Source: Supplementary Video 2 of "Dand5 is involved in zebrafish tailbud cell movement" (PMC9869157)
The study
The authors use live imaging and fate mapping in zebrafish embryos to ask how left-right signals relate to the behaviour of tailbud cells close to Kupffer's vesicle (KV), the fish left-right organizer.

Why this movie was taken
It shows manual 3D tracking, in Imaris, of individual GFP-positive cells near the KV that are not part of it. The embryo is a live Tg(sox17:GFP) embryo without the dand5 mutation, starting at 11 somites. Grey is GFP from two-photon z-stacks; the line labels KV cells, these neighbouring cells and endodermal cells. Cyan spots mark tracked cells on the embryo's left, magenta spots those on its right. Track lines are coloured by elapsed time, purple/blue early to red late; full tracks are already drawn in the first frame. Single panel, apparently dorsal view with anterior up (stated for the companion movies). Acquired every 3 min; printed clock 0:00:00 to 1:42:00. Scale bar 50 µm.

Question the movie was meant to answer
How do the tracked cells beside the KV move over time, and how do the two sides compare?

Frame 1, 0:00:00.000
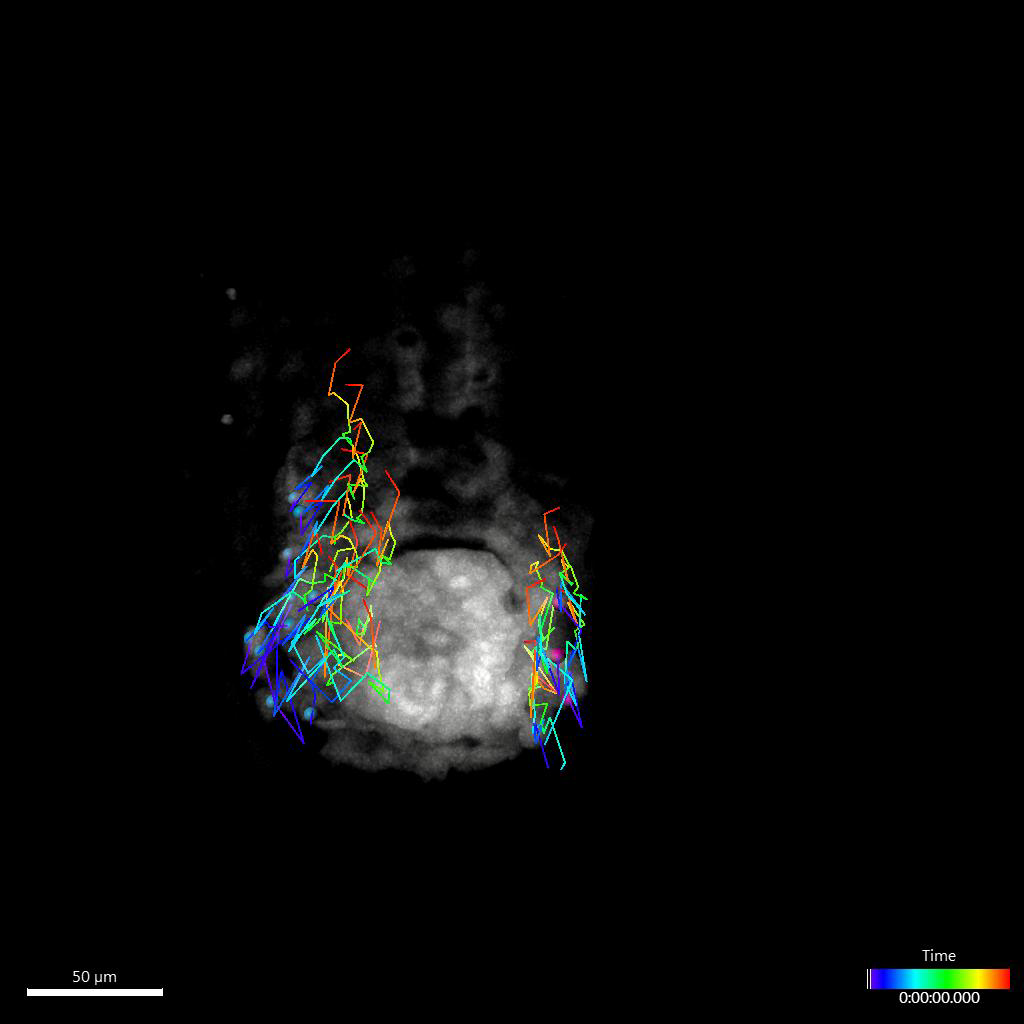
The Kupffer's vesicle (KV) is a closed, ciliated epithelium around a fluid-filled lumen at the posterior end of the embryo. In other work, its cilia drive a leftward flow that lowers *dand5* on the left, which frees Nodal signalling there before it spreads into the left lateral plate mesoderm; in wild-type embryos *dand5* is already mainly right-sided from 8 somites (PMC8047213). By 11 somites that asymmetry should therefore normally be in place. This embryo carries no dand5 mutation, so it shows how the neighbouring cells behave with that pathway intact.

The KV is still a compact, rounded organ about 60 µm wide. Its strongly sox17:GFP-positive cells appear as a nearly filled disc, probably because overlying epithelium masks the lumen. Dimmer GFP-positive cells flank it and continue as a thin band around its rear, so the future left and right neighbours belong to one rim of cells beside and behind the organ. Fainter, probably endodermal tissue lies ahead. About nine or ten tracked cells sit on the left, against about three visible on the right; tracking choices may contribute to that difference.

The cells have not yet moved, but the pre-drawn paths preview their routes. Left cells will go anteriorly and toward the midline, some past the KV's front edge; right paths stay shorter and closer to its flank. Many paths share an early posterior dip, so whole-tissue movement or a change of view probably adds to individual migration.

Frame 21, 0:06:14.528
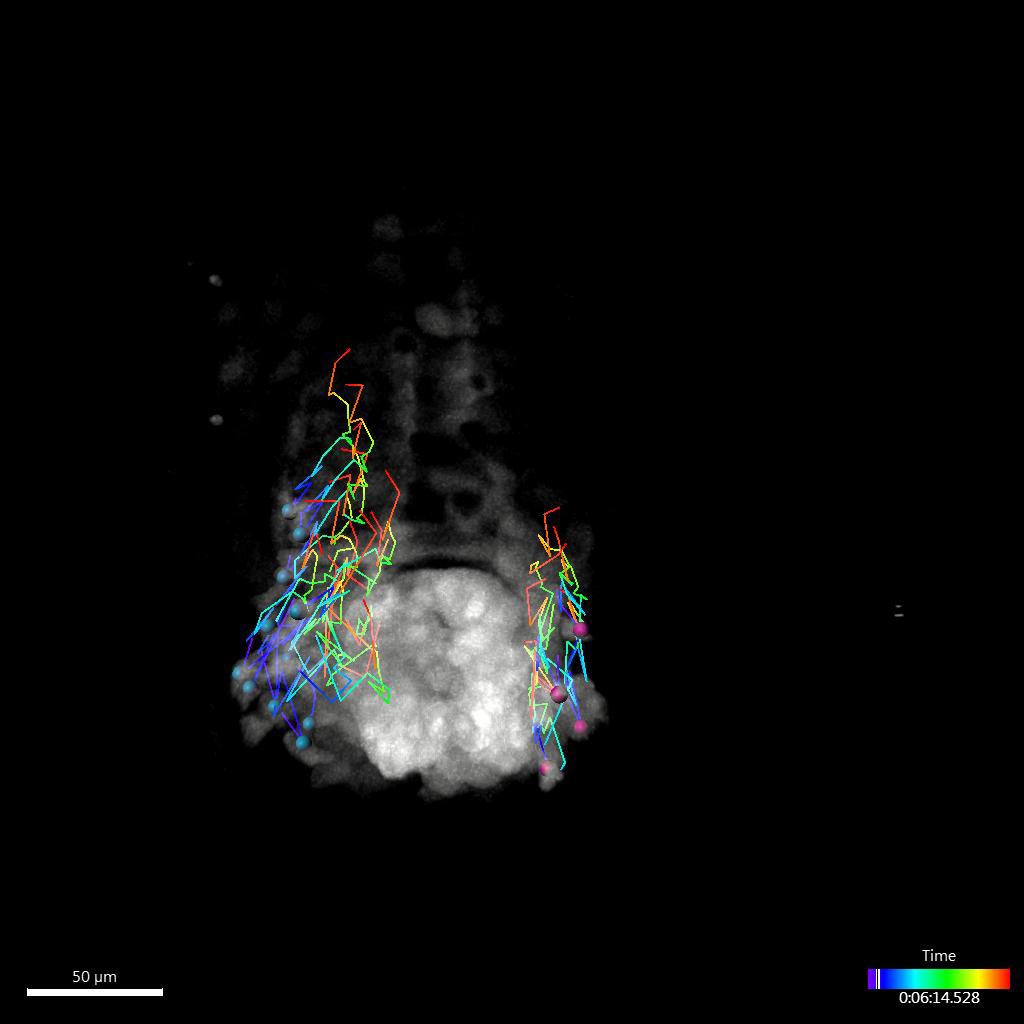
The KV and its neighbours keep nearly the same arrangement, so this interval shows little of the cells' own migration. The whole image enlarges by about 5%, most simply because the embryo's depth or viewing distance changed. Together with a small shift, this carries the KV's front edge back about 8 µm in six minutes, most left tracked cells roughly 5-14 µm and right cells about 10-14 µm, while the vacuole-like holes in the axial tissue ahead move only about 2 µm.

Axis elongation is not needed to explain the retreat. In a companion recording of apparently the same embryo without these size changes (Supplementary Video 1), the KV's front edge and the axial holes move together over these minutes, about 4 µm toward the head.

Relative to the KV, no clear anterior advance has begun on either side, and several cells move slightly outward, as an enlargement would produce. The KV stays compact, with its bright posterior cells more exposed, probably through the changed view. A fourth tracked right cell is now visible.

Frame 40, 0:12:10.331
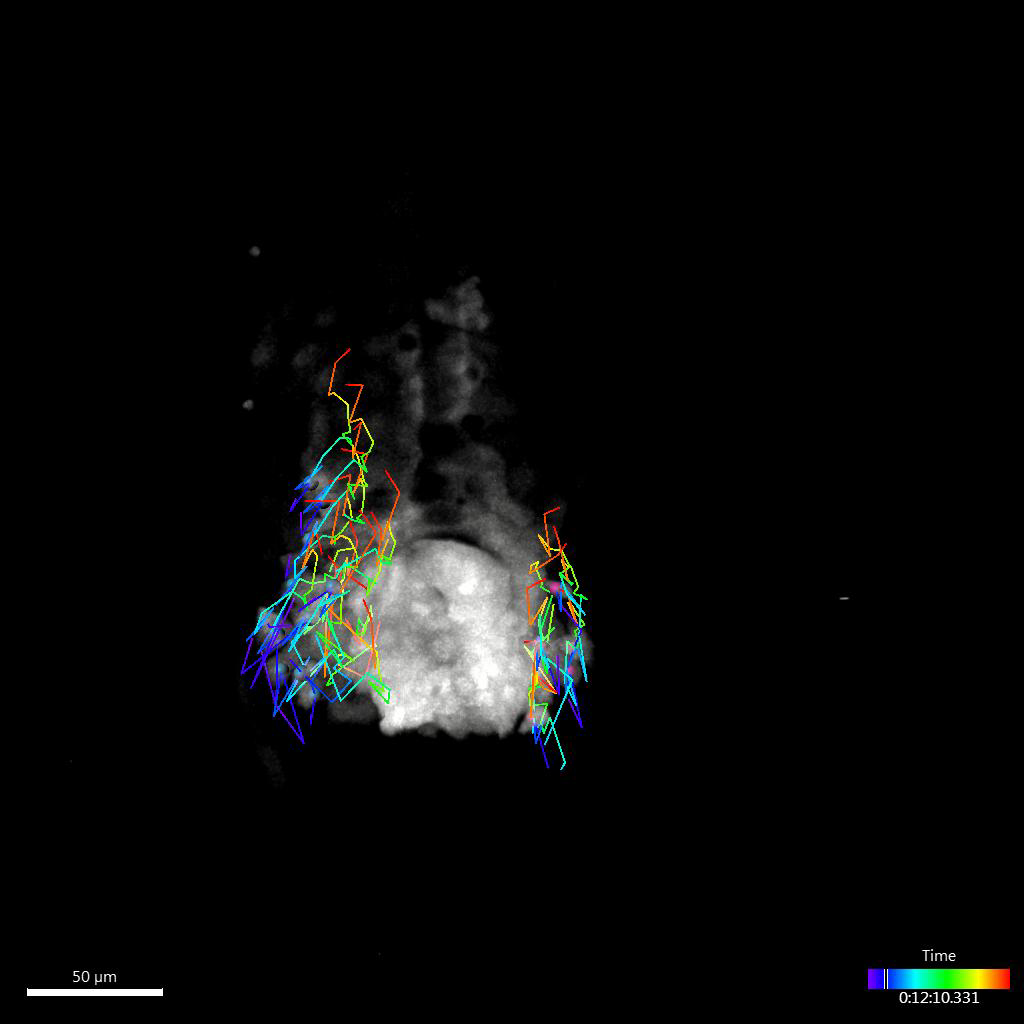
The KV and its neighbours again keep nearly the same arrangement, so little independent migration can be read from this interval. The whole image shrinks by about 11-13%, which undoes the earlier retreat: the KV's front edge advances about 10 µm, while cells on both flanks move roughly 9-20 µm forward and several microns toward the midline.

The flanking cells seem to converge on the KV, but unattached specks on both sides also move inward by more than 10 µm, as a shrinking view would produce. In the companion recording of apparently the same embryo, the KV's front edge and the axial vacuoles stay level within about 1 µm over these minutes, so the posterior body makes no comparable headward swing. The change of view could also explain the abruptly flattened posterior KV edge and the loss of dim tissue behind it; neither shows that KV cells have left or the organ has shrunk. The KV remains a coherent epithelial organ, and no reliable left-right difference has emerged; right cells advance at least as far as left.

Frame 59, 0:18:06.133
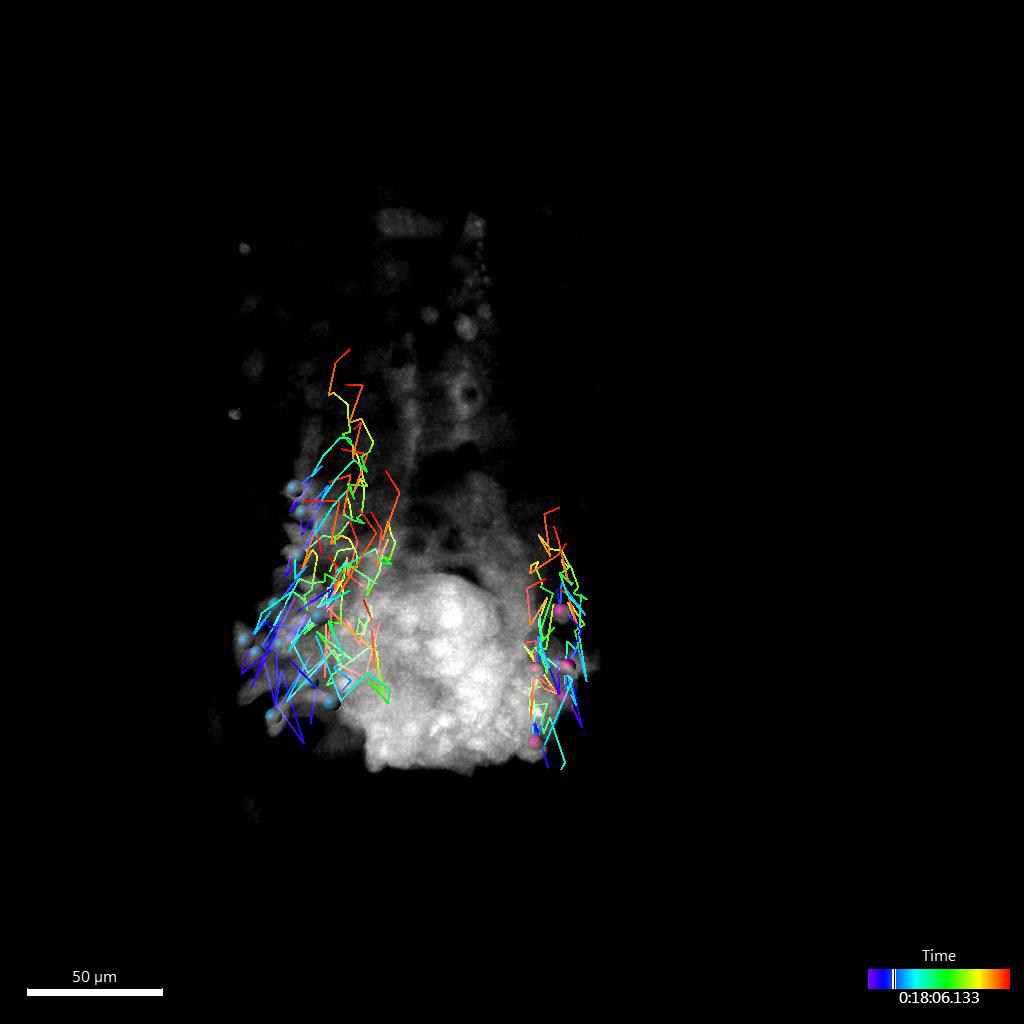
The neighbouring cells on both sides probably begin to part from the axial tissue, although a change of view hides it here. The whole image enlarges by about 4-7%, carrying the KV's front and rear edges back about 12-14 µm and right cells roughly 8-10 µm. A left cell beside the KV moves about 11 µm back and 4 µm outward, and the most anterior left cells shift mainly outward. Unattached specks also shift outward and apart, so this apparent tailward swing is mostly not tissue movement.

In the companion recording of apparently the same embryo, free of these size jumps, the axial vacuole retreats about 3 µm while the leading cell on each side advances about 3-4 µm. The leaders thus gain roughly 6-7 µm on the axis, by similar amounts left and right. Active migration, or tissue sliding tailward between them, could produce this.

Several left cells now look separate and angular, perhaps loosely attached and motile. The enlargement contributes to the broader-looking KV, and depth change may bring the anterior GFP-positive tissue into view. The KV remains coherent, and no dependable left-right difference has appeared.

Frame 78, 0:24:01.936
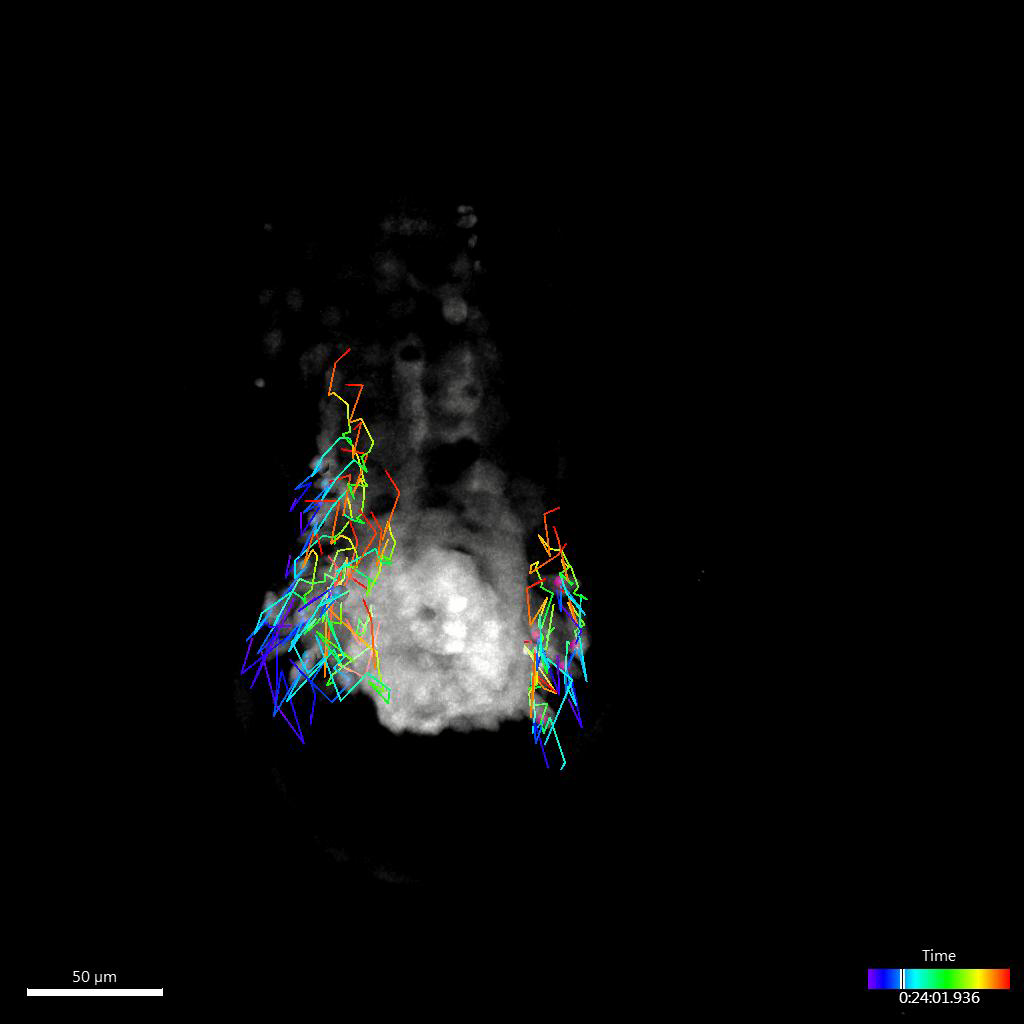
The neighbouring cells keep gaining slightly on the axial tissue on both sides. The apparent headward swing of the posterior body comes mostly from the whole image shrinking by about 7-10%: the KV's front edge advances about 9 µm, its rear edge about 14 µm and right cells a matching 9-14 µm, whereas the axial vacuole ahead hardly moves.

Most left cells that can be followed move 7-12 µm forward and 7-11 µm toward the midline, while right cells hold their lateral position or edge slightly outward. An unattached speck on the left moves just as far inward and forward, so the view change explains much of this apparent left-right difference. In the companion recording of apparently the same embryo, the leading left and right cells each gain about 4 µm on the vacuole, and the left leader closes about 4 µm sideways on it. Advance is therefore bilateral, and only a small left inward shift remains, which roll could also produce. The most posterior left cell may have gone further, perhaps 25 µm, but its identity is uncertain.

The KV remains coherent. A dark gap about 5 µm wide among its bright cells could be a glimpse of lumen or simply a space between cells. At least five right cells are now visible with tracking marks.

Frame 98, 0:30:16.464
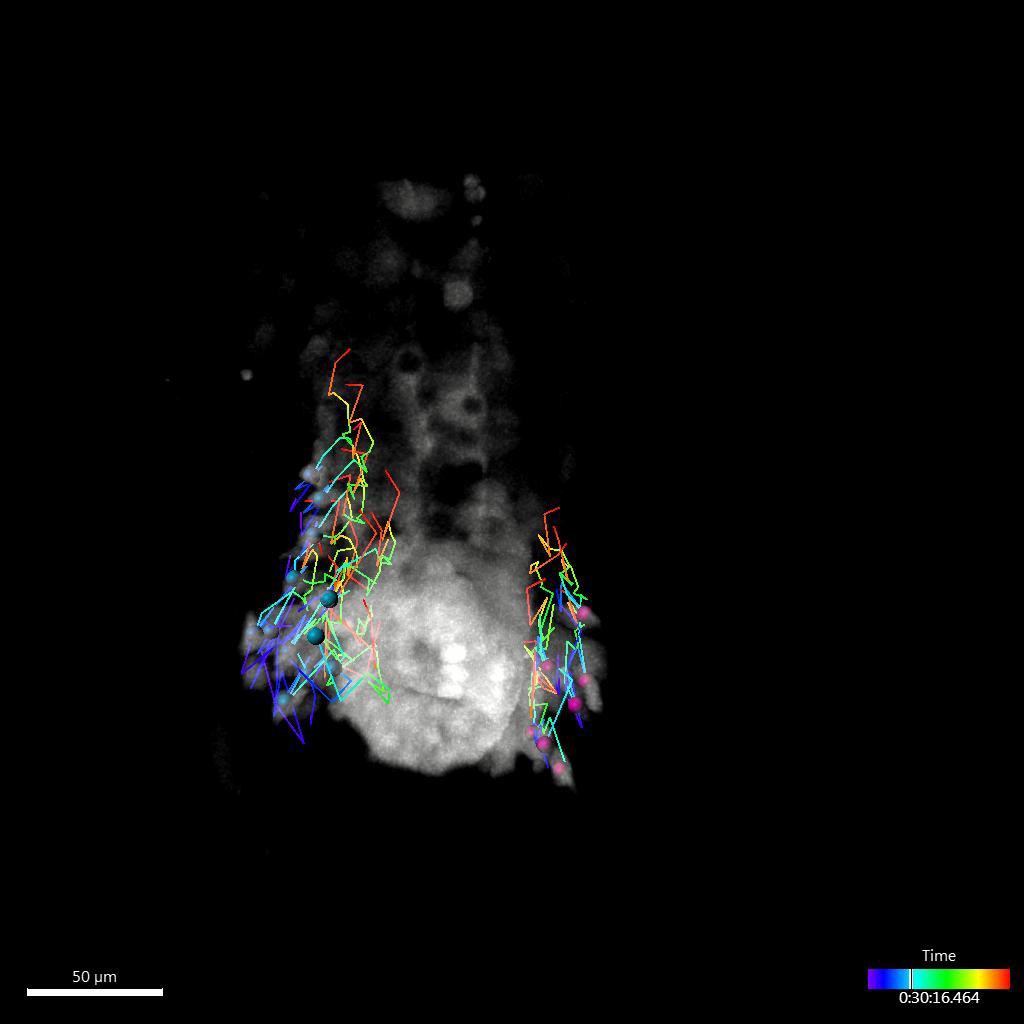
The axial tissue and KV slide tailward while the most anterior left cells lag behind, so those cells gain ground on the midline. The size of the movement is exaggerated here, because the whole image enlarges by about 10%: the dark gap and bright cells inside the KV move back about 15-18 µm, right cells mostly 11-19 µm, and axial vacuoles well ahead only 4-5 µm. In the companion recording of apparently the same embryo, without this jump, the KV and the axial vacuole both retreat about 7-8 µm, the leading right cell about 5 µm and the leading left cell only 2 µm.

That gives a gain of about 6 µm on the left and 3 µm on the right. Here too the most anterior left cells retreat just 3-5 µm, less than the axial cavity near their level (about 9 µm). Left cells, right cells and an unattached left speck all shift outward, as enlargement would produce, so the lateral movement says little about convergence.

The gap widens to roughly 10 µm, making a view of lumen more plausible, although refocusing and enlargement could also widen it. Several right cells appear elongated and separate, compatible with motility. At least seven right cells are now visible with tracking marks.

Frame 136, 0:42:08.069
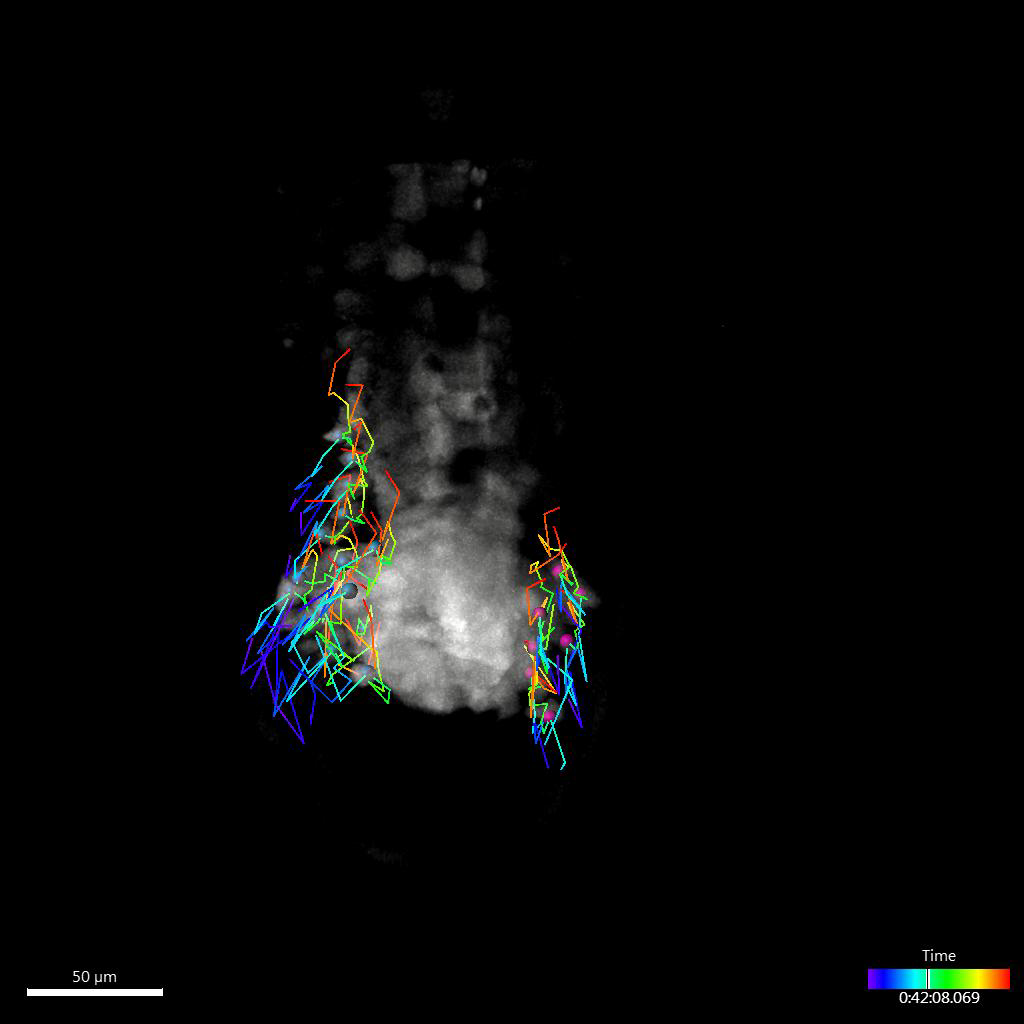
The neighbouring cells on both sides gain clearly on the axis, mainly because axial tissue and KV slide tailward past them. In the companion recording of apparently the same embryo, shown without large size jumps, the axial vacuole retreats about 10 µm and the KV about 8 µm over these 12 minutes, while the leading left cell stays put and the leading right cell slips back only 4 µm. The gain is thus roughly 10 µm on the left and 6 µm on the right, through migration or shear past the midline.

Here the whole image also shrinks by 10-15%, which turns that standing-still into a headward advance of about 15 µm for the anterior left cells and 15-25 µm for right cells, against roughly 13 µm for the KV's bright cells. The left cells' apparent 10 µm inward shift is shared by an unattached left speck (15 µm) and is largely the same effect. In the companion view the leaders on the two sides draw only about 6 µm closer together, and the axial vacuoles also move closer, from about 19 to 14 µm apart. Narrowing of the axis or body roll could explain that; a specifically left-sided convergence is not supported.

The KV stays coherent. Its gap disappears here and its rear edge flattens, but the companion view still shows both gap and rounded rear, so neither marks lumen closure or cell loss.

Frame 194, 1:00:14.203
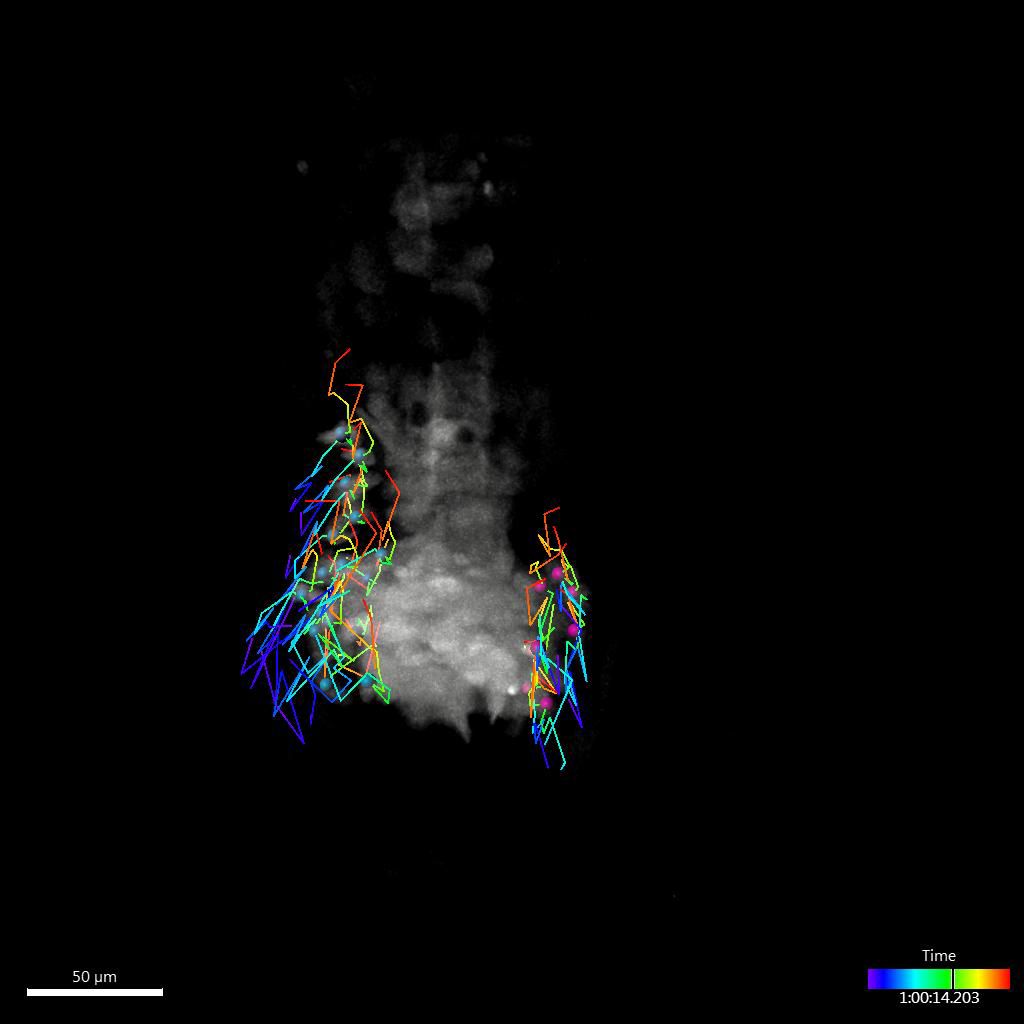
The neighbouring cells on both sides hold or slightly improve their position while the midline slides tailward, so they gain ground on it. Over 18 minutes, the followed axial vacuole retreats about 12 µm, mostly in the first 12, and the KV's front and rear edges retreat roughly 5-11 µm. The two most anterior left cells slip back up to 5 µm and recover fully; right cells end between 5 µm back and, for one, about 10 µm forward. In the companion recording of apparently the same embryo, the leading cells gain about 12 µm on the vacuole on each side, so forward gain is bilateral and equal here.

This steadier separation strengthens the case for relative movement, through migration or shear as the axis extends. The axial tissue also remodels: the large dark cavity between the vacuole and the KV narrows to a thin line by about 0:54 and then disappears, leaving a continuous GFP-positive column joined to the KV. Cells closing around the space are the likely cause, since the companion view shows the same loss. Tissue farther ahead shifts a few microns headward, compatible with stretching. One or two left cells near the KV move about 5 µm inward.

The KV remains coherent. Its newly pointed rear edge could reflect cells extending or loosening; the companion view shows similar projections, so focus alone is a weaker explanation.

